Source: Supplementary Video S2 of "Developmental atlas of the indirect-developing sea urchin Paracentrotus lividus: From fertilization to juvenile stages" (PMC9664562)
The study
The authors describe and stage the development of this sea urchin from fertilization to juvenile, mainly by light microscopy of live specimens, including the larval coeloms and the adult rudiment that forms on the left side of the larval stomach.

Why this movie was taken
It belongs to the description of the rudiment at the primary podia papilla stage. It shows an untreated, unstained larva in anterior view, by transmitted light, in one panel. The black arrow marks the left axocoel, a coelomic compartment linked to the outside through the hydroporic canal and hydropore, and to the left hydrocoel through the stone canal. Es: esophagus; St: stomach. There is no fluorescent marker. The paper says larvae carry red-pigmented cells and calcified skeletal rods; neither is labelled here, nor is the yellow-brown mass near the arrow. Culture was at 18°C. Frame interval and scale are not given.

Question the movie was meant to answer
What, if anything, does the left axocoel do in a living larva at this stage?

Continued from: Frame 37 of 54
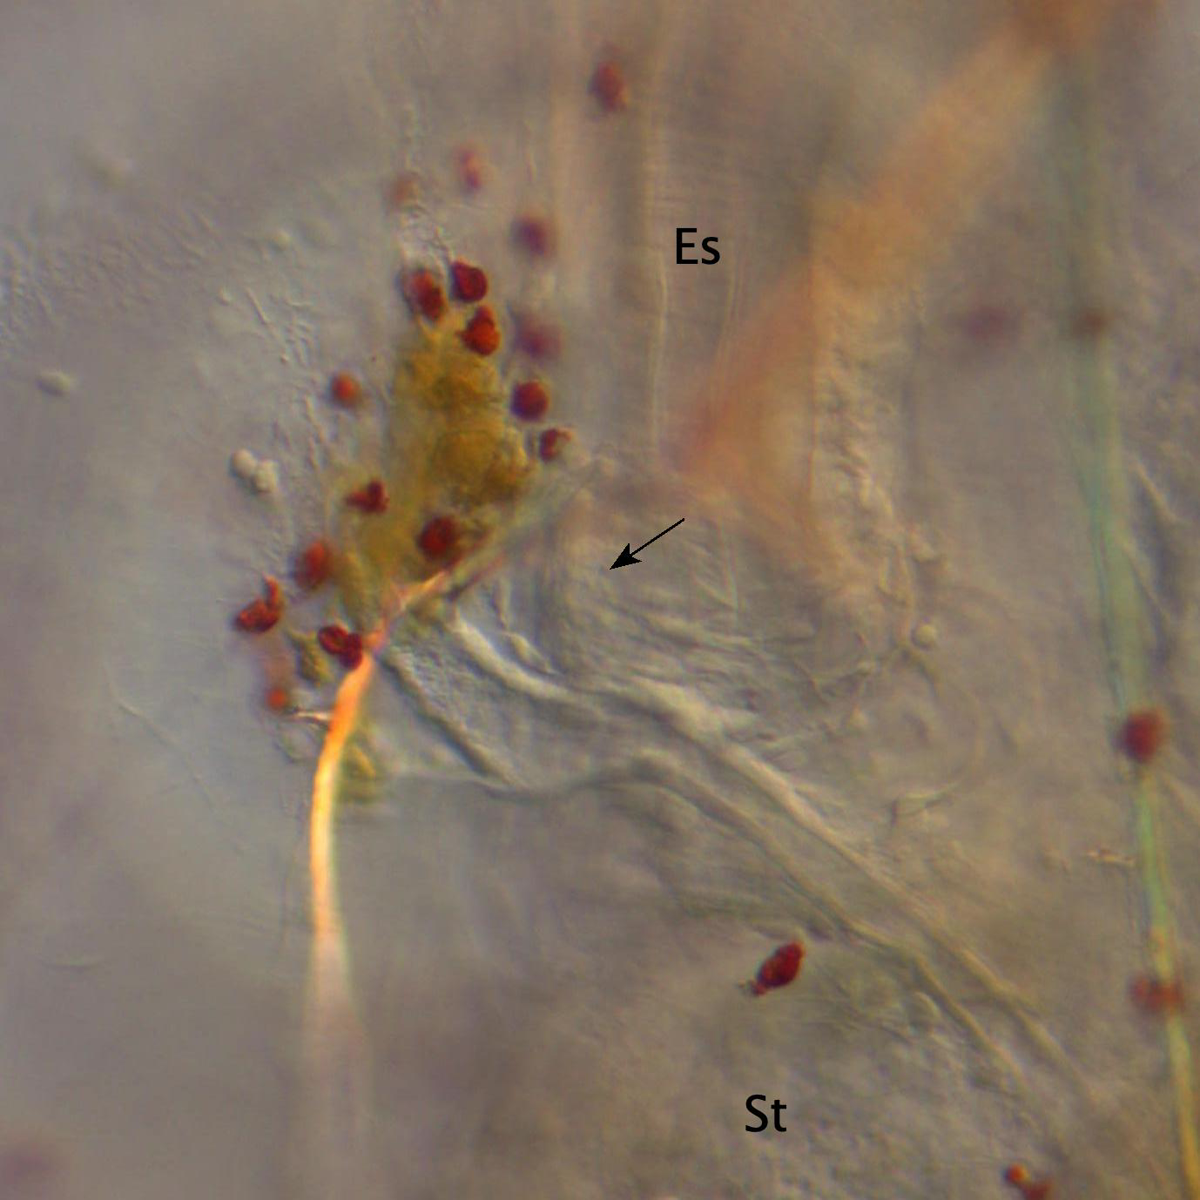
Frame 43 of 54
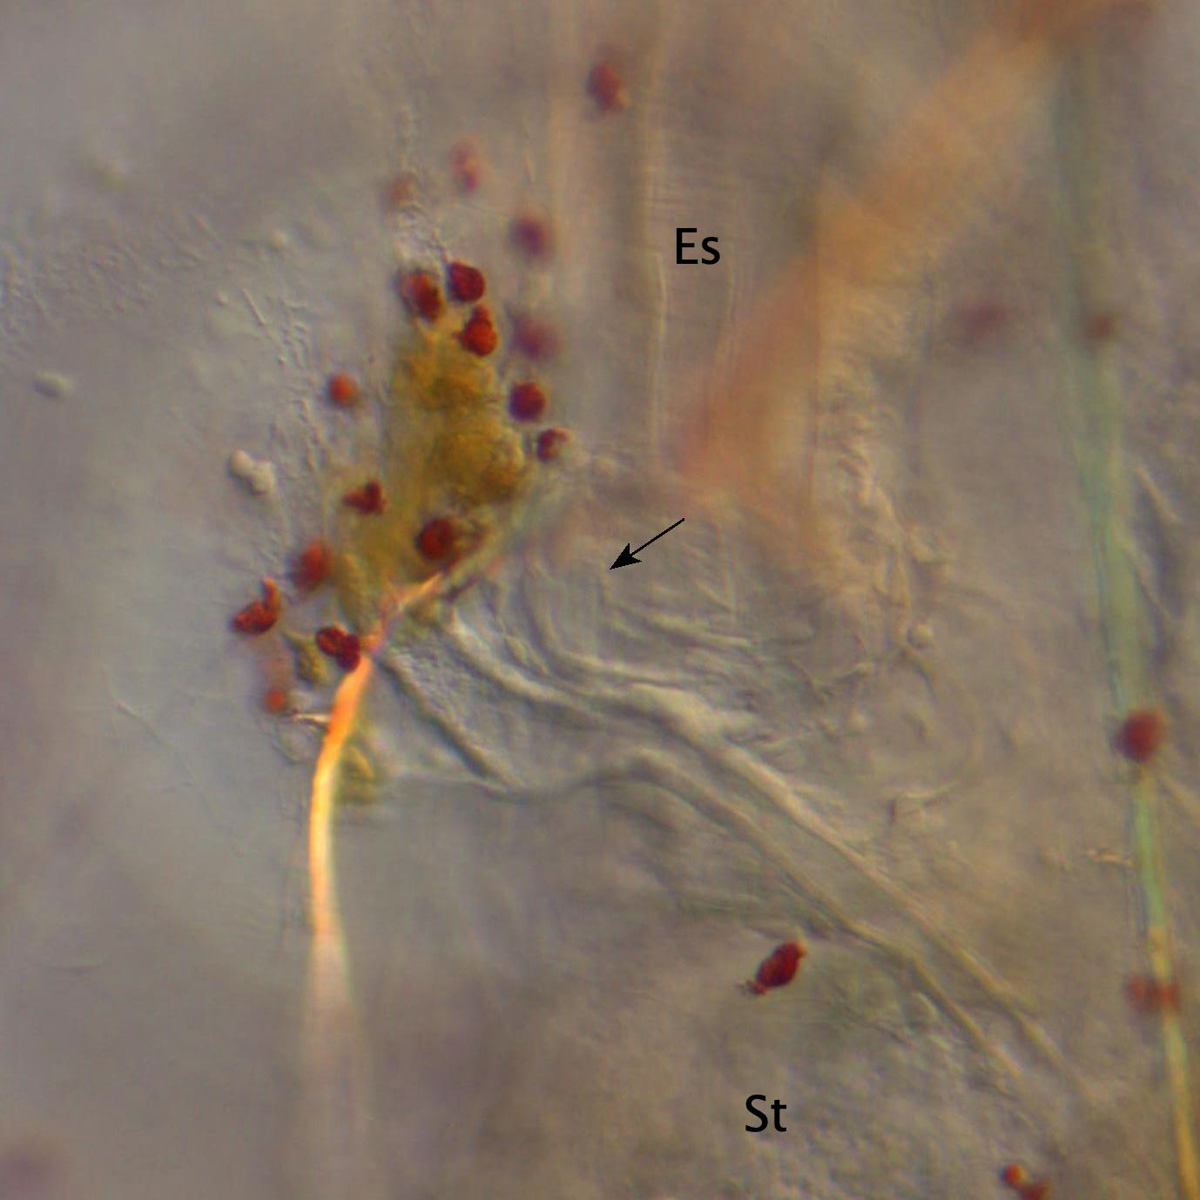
The axocoel holds its third contraction for several frames and then releases it. The wall stays near the arrow but sharpens from a soft shadow into a curved edge. The sac's floor then settles and the lower wall peels away first, and by the end the whole wall is a crisp arc bowed toward the skeletal rod, with a clear zone opening between it and the folds at the arrow tip. The sac is filling but has not yet reached its outermost position.

Contractile cells in the coelomic epithelium probably let go progressively, starting along the floor, while elastic recoil or returning fluid rounds the sac out. The rod and pigmented cells shift together slightly in the same direction, much less than the wall, so drift explains only part of the displacement. The short kinked folds beside the band remain visible and hold their place. Release again comes about fifteen frames after the previous one. The esophagus shows no matching squeeze, and no fluid flow is visible.

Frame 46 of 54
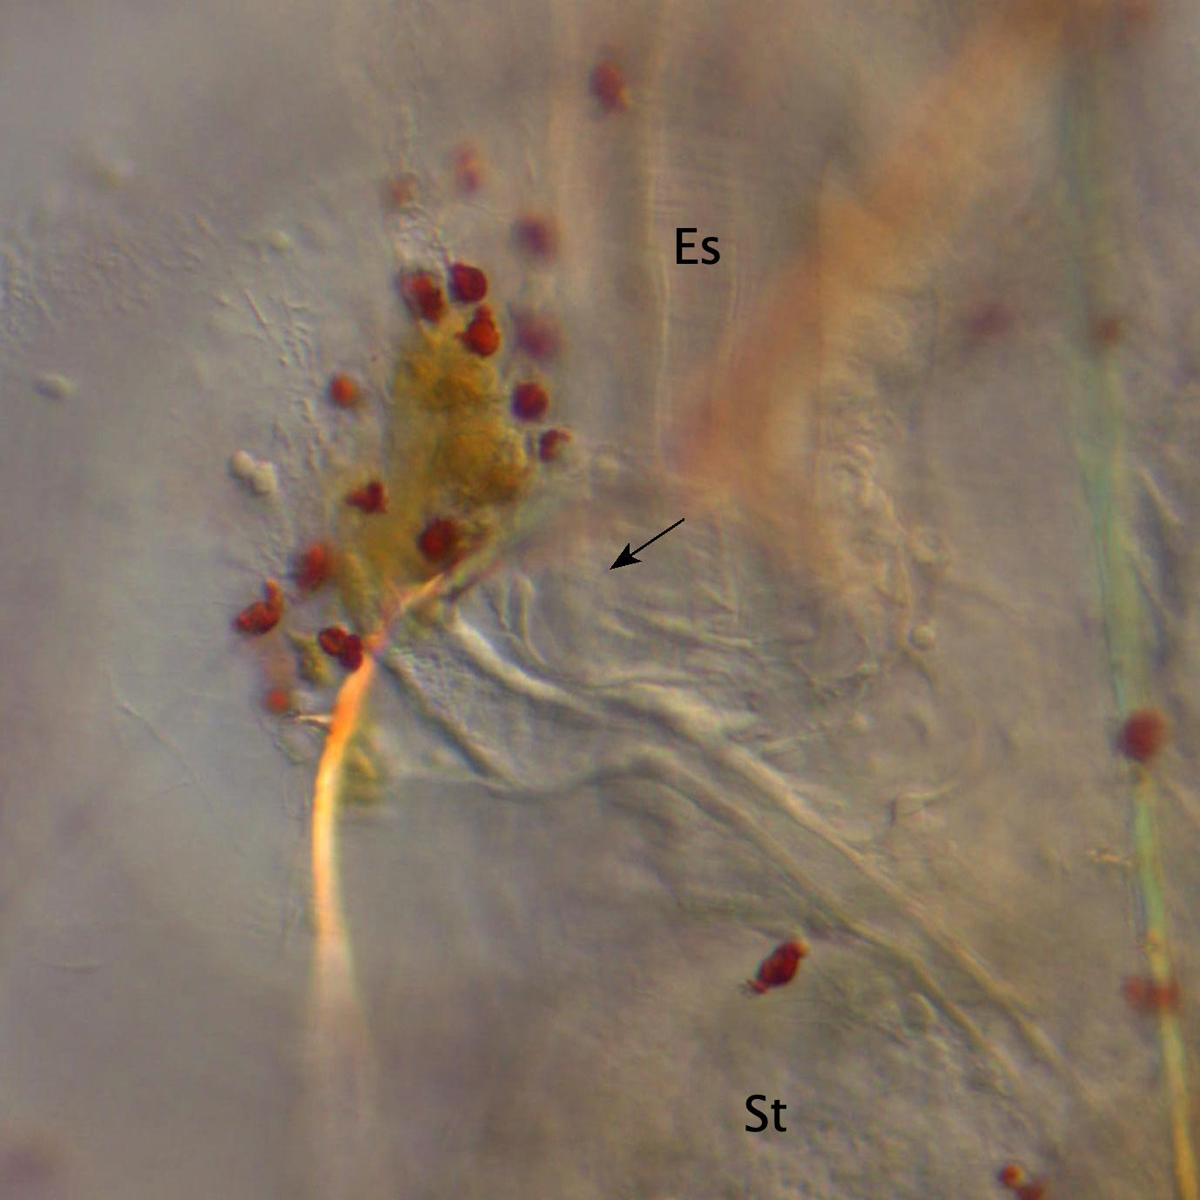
The axocoel completes its third refilling and stands fully expanded. Its wall moves still farther from the arrow until it is a thin, bright line close against the short, kinked folds beside the refractive band, slightly beyond its position at the end of the last two refillings. The lumen shows as a broad, smooth zone between this line and the folds at the arrow tip. A soft, straight shading within that zone lies nearer the arrow, but the wall itself remains traceable outside it, so the shading is probably another level of the sac wall and not an inward stroke.

The contractile cells are probably relaxed and the sac held round by fluid or by the stretch of its wall. The kinked folds keep their place as the wall comes up to them, which again marks them as neighbouring tissue. The rod and pigmented cells shift only slightly, and the esophagus shows no squeeze. Full expansion has returned about fifteen frames after the previous one, and no fluid flow is visible.

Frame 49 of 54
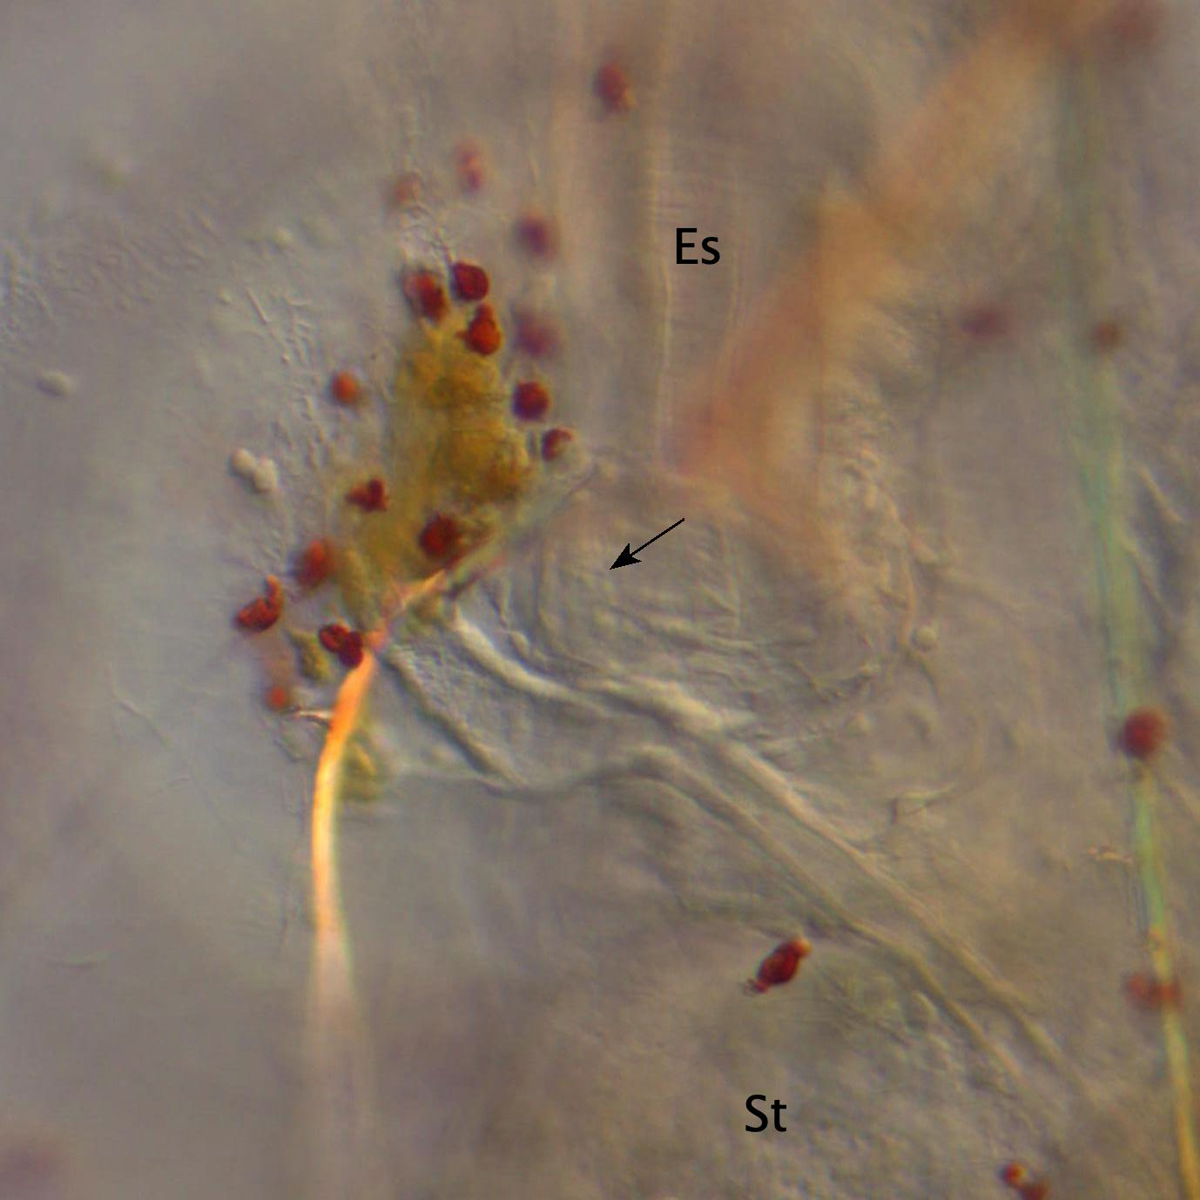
The axocoel passes from full expansion into its fourth contraction. The wall stays near its outermost position for about a step, forms a crisp arc bowed toward the skeletal rod and curving into the refractive band, and then moves inward, so that by the end it is a softer, straighter edge nearer the arrow. Contractile cells in the coelomic epithelium have probably just begun to shorten, after only a brief pause at full expansion. The pause is shorter than the hold at full contraction.

The short kinked folds stay beside the band as the wall leaves them, as before. The inward shift is larger than the slight drift of the rod and pigmented cells, and the same sequence of thin line, crisp arc and softening edge opened the earlier contractions, so a focus change is an unlikely cause. The timing also fits, since the stroke starts about fifteen frames after the last one began. The esophagus shows no squeeze, and fluid movement remains unseen.

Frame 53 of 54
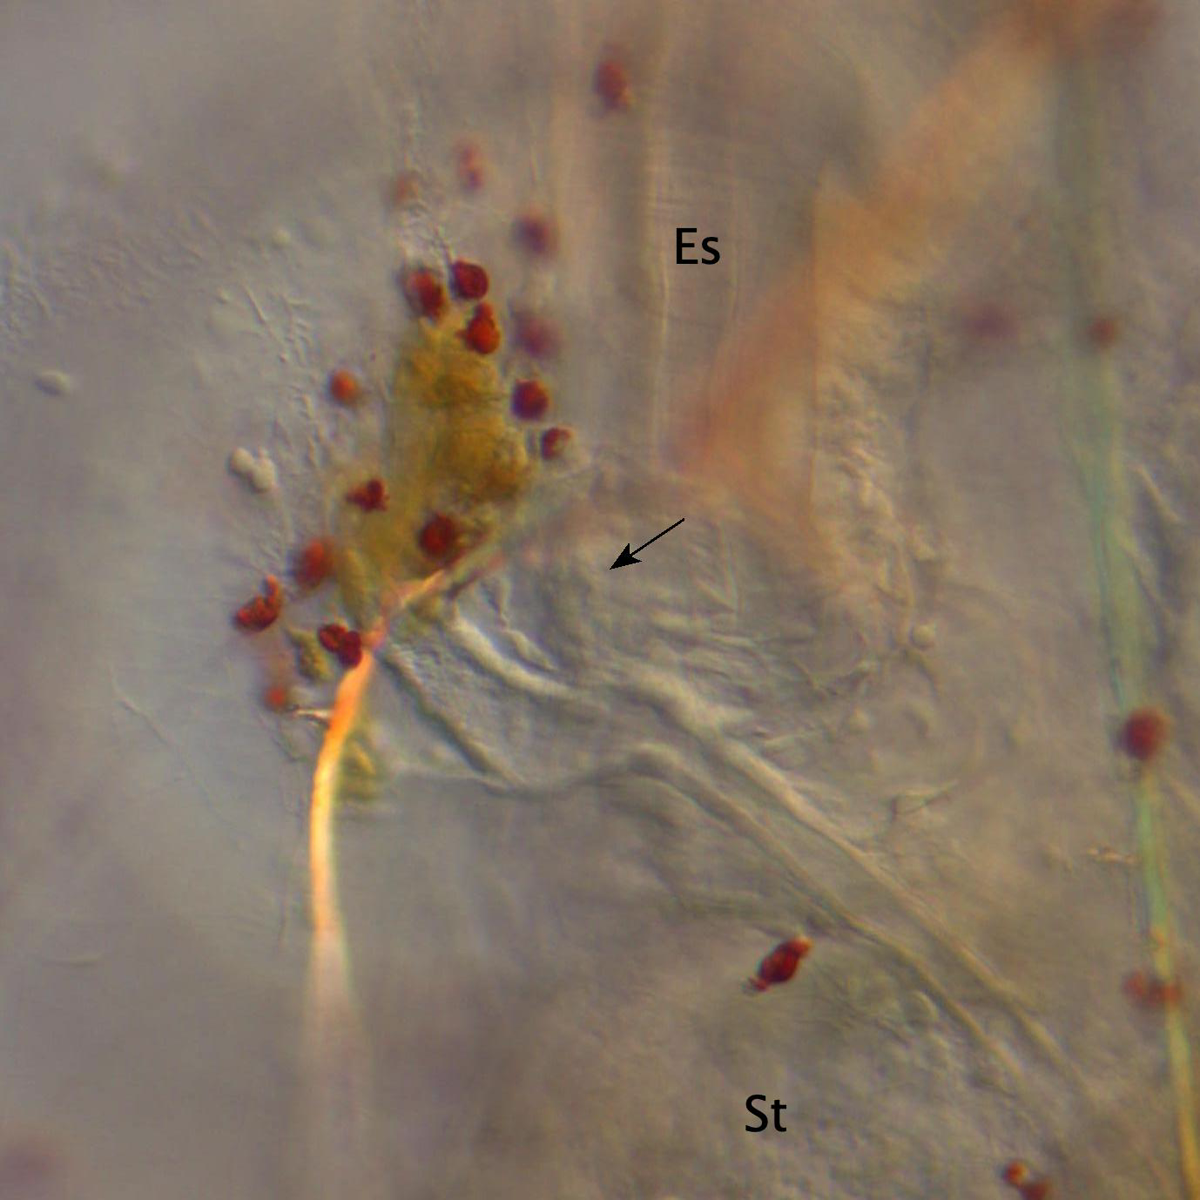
The axocoel carries through its fourth contraction. Its wall moves toward the arrow step by step, losing its clear edge and ending as a broad, soft shadow, while the gap on the skeletal-rod side widens. The sac's floor rises along the refractive band at the same time. The kinked folds in the gap stay beside the band, again as expected of neighbouring tissue. The rod and pigmented cells hold almost still, and the esophagus shows no matching squeeze.

Contractile cells in the coelomic epithelium are probably shortening gradually, as in the earlier strokes. The sac's far outline moves only with the larva, so the visible motion comes from the wall facing the rod and from the floor. This stroke is deeper than the third.

Taken together, the strokes show a left axocoel that pulses rhythmically, once in about fifteen frames, with some variation in depth. It probably moves fluid through the hydroporic or stone canal, but flow, its direction and the contractile cells themselves remain unseen, and this stroke hasn't released.

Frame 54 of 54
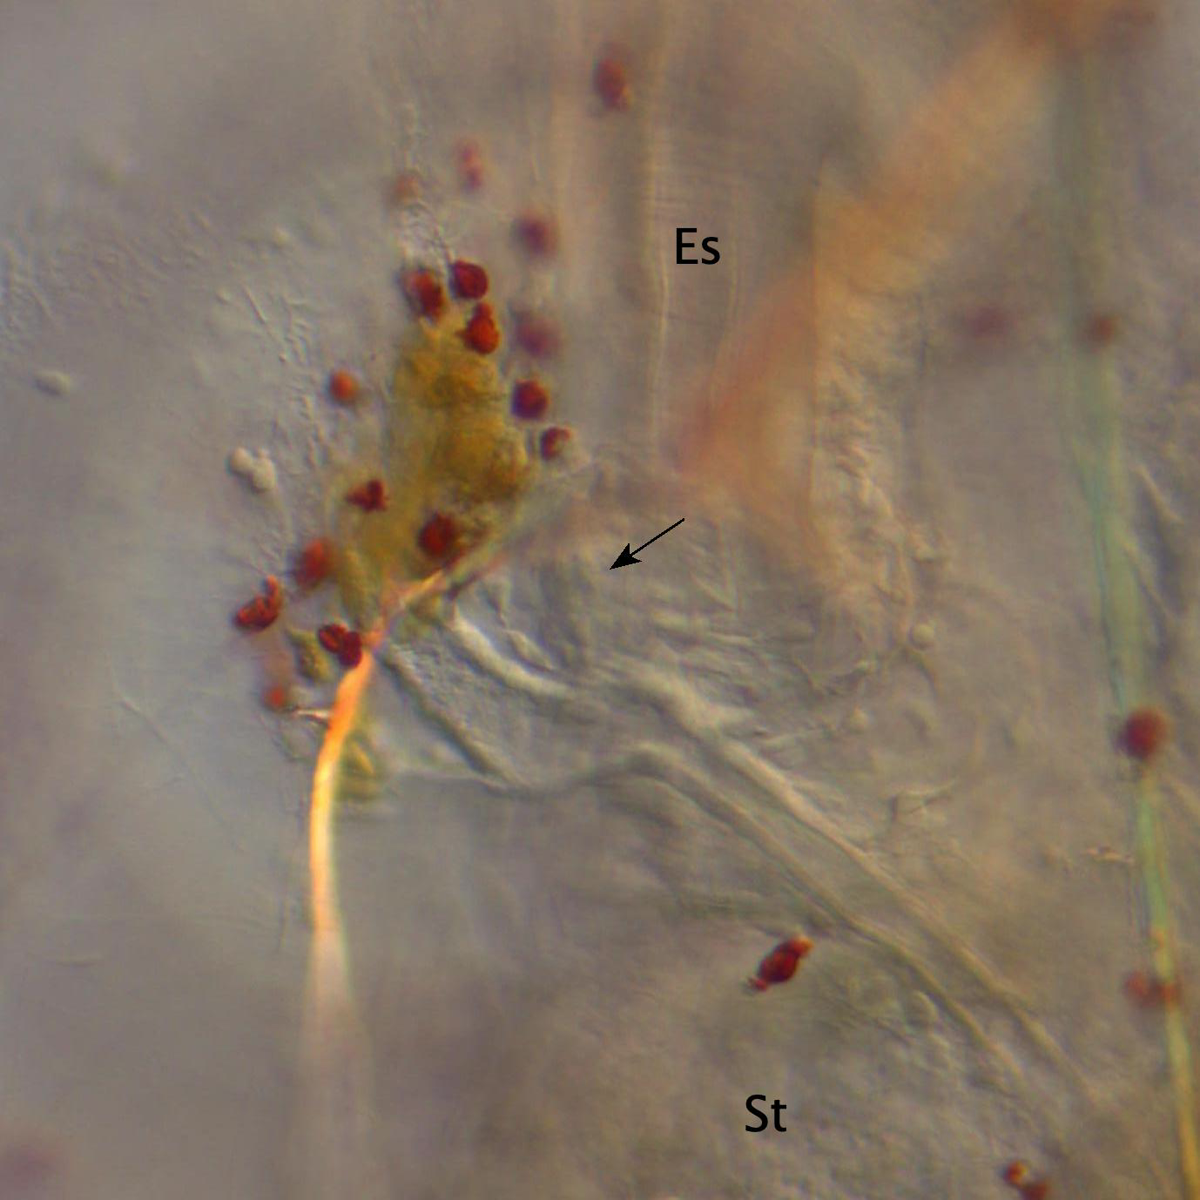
The axocoel stays contracted as the movie ends, with no release of its last stroke. The wall remains a soft, nearly straight shadow close to the arrow. Its edge is slightly more distinct than one frame earlier, but any further inward shift is too small to separate from a slight change in tilt or focus. The skeletal rod, pigmented cells and visible esophageal walls hold their positions.

The inward stroke has therefore probably slowed or reached its limit, with contractile cells in the coelomic wall still shortened and the sac not yet refilling. The wall looks as it did early in the first two holds, so the sac is probably at the start of a hold, though a single step can't prove it.

The movie thus leaves the left axocoel mid-cycle. Its repeated, local and evenly timed wall movements support active, rhythmic pulsing over a passive reservoir, but whether each pulse drives fluid toward the hydropore, the hydrocoel or both remains unresolved.

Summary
The left axocoel is a thin-walled coelomic sac beside the esophagus. It connects to seawater through the hydroporic canal and to the left hydrocoel through the stone canal. Over the movie it pulsed rhythmically, with four contractions and three complete refillings. The wall was fully outward at frame 1, frames 15–16, frames 30–31 and frames 45–46, so one cycle took about fifteen frames. Each contraction moved the wall toward the arrow over about four to seven frames (frames 1–6, 16–21, 31–35 and 46–53). After each of the first three, the sac held its contracted shape for about five frames and then refilled over about three to four (by frames 15, 30 and 45). The fourth was still held at frame 54. The floor of the sac rose and fell with the wall. The skeletal rod and pigmented cells drifted by a small fraction of the wall's travel. Contractile cells in the coelomic epithelium probably drive the inward strokes, with recoil or returning fluid refilling the sac. The frame interval is not given, so no rate in seconds can be stated.

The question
The left axocoel is an active, rhythmic chamber: its wall contracts, holds and relaxes at nearly even intervals. The movie answers the question partly. It shows clearly that the sac changes shape, best in the open sac of frames 15, 30 and 45 compared with the inward, blurred wall of frames 8, 23 and 54. One focus step, between frames 9 and 10, changes the whole view but not the wall's position. The visible esophageal walls show no matching squeeze, whereas the paper's separate movie of swallowing shows sudden, obvious movements, so swallowing explains the pulse poorly. The movie does not show contractile cells, a measured volume change, or fluid passing through either canal, so pumping and its direction remain inferences.

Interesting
First, the timing is steadier than the depth. Full expansions recur every fourteen to sixteen frames, but the third contraction is shallower than the others. I am confident of the rhythm and moderately sure of the depth difference, because the wall blurs when contracted and the larva drifts. A pacemaker in the coelomic wall, or a fill-and-release cycle set by fluid pressure, could keep such time. Timed recordings with calcium imaging and neurotransmitter blockers would test this.

Second, the wall facing the skeletal rod and the floor of the sac move, while the far outline moves only with the larva. Contractile cells may be concentrated there, or the far side may be tethered. I am moderately sure of the asymmetry, though only one optical plane is seen. In other sea urchin larvae the left coelom is proposed to filter body-cavity fluid and release it through a ciliated canal and the hydropore (PMC12113024), so the pulse may help that flow or instead drive fluid into the water vascular system. Phalloidin and myosin staining, rapid three-dimensional imaging and tracer injected into the body cavity would separate these.

Third, the pigmented cell over the stomach changes shape slowly while staying in place: it is long with a thin forked process at frame 1, and shorter with a thicker, knobbed process from about frame 31. In sea urchin larvae pigment cells are immune cells with surveillance-like motility that round up and migrate to the gut after exposure to some bacteria (PMC5457136). Confidence that this is active surveying is low to moderate, because rotation could mimic part of it. Membrane labelling and longer recording would test it.

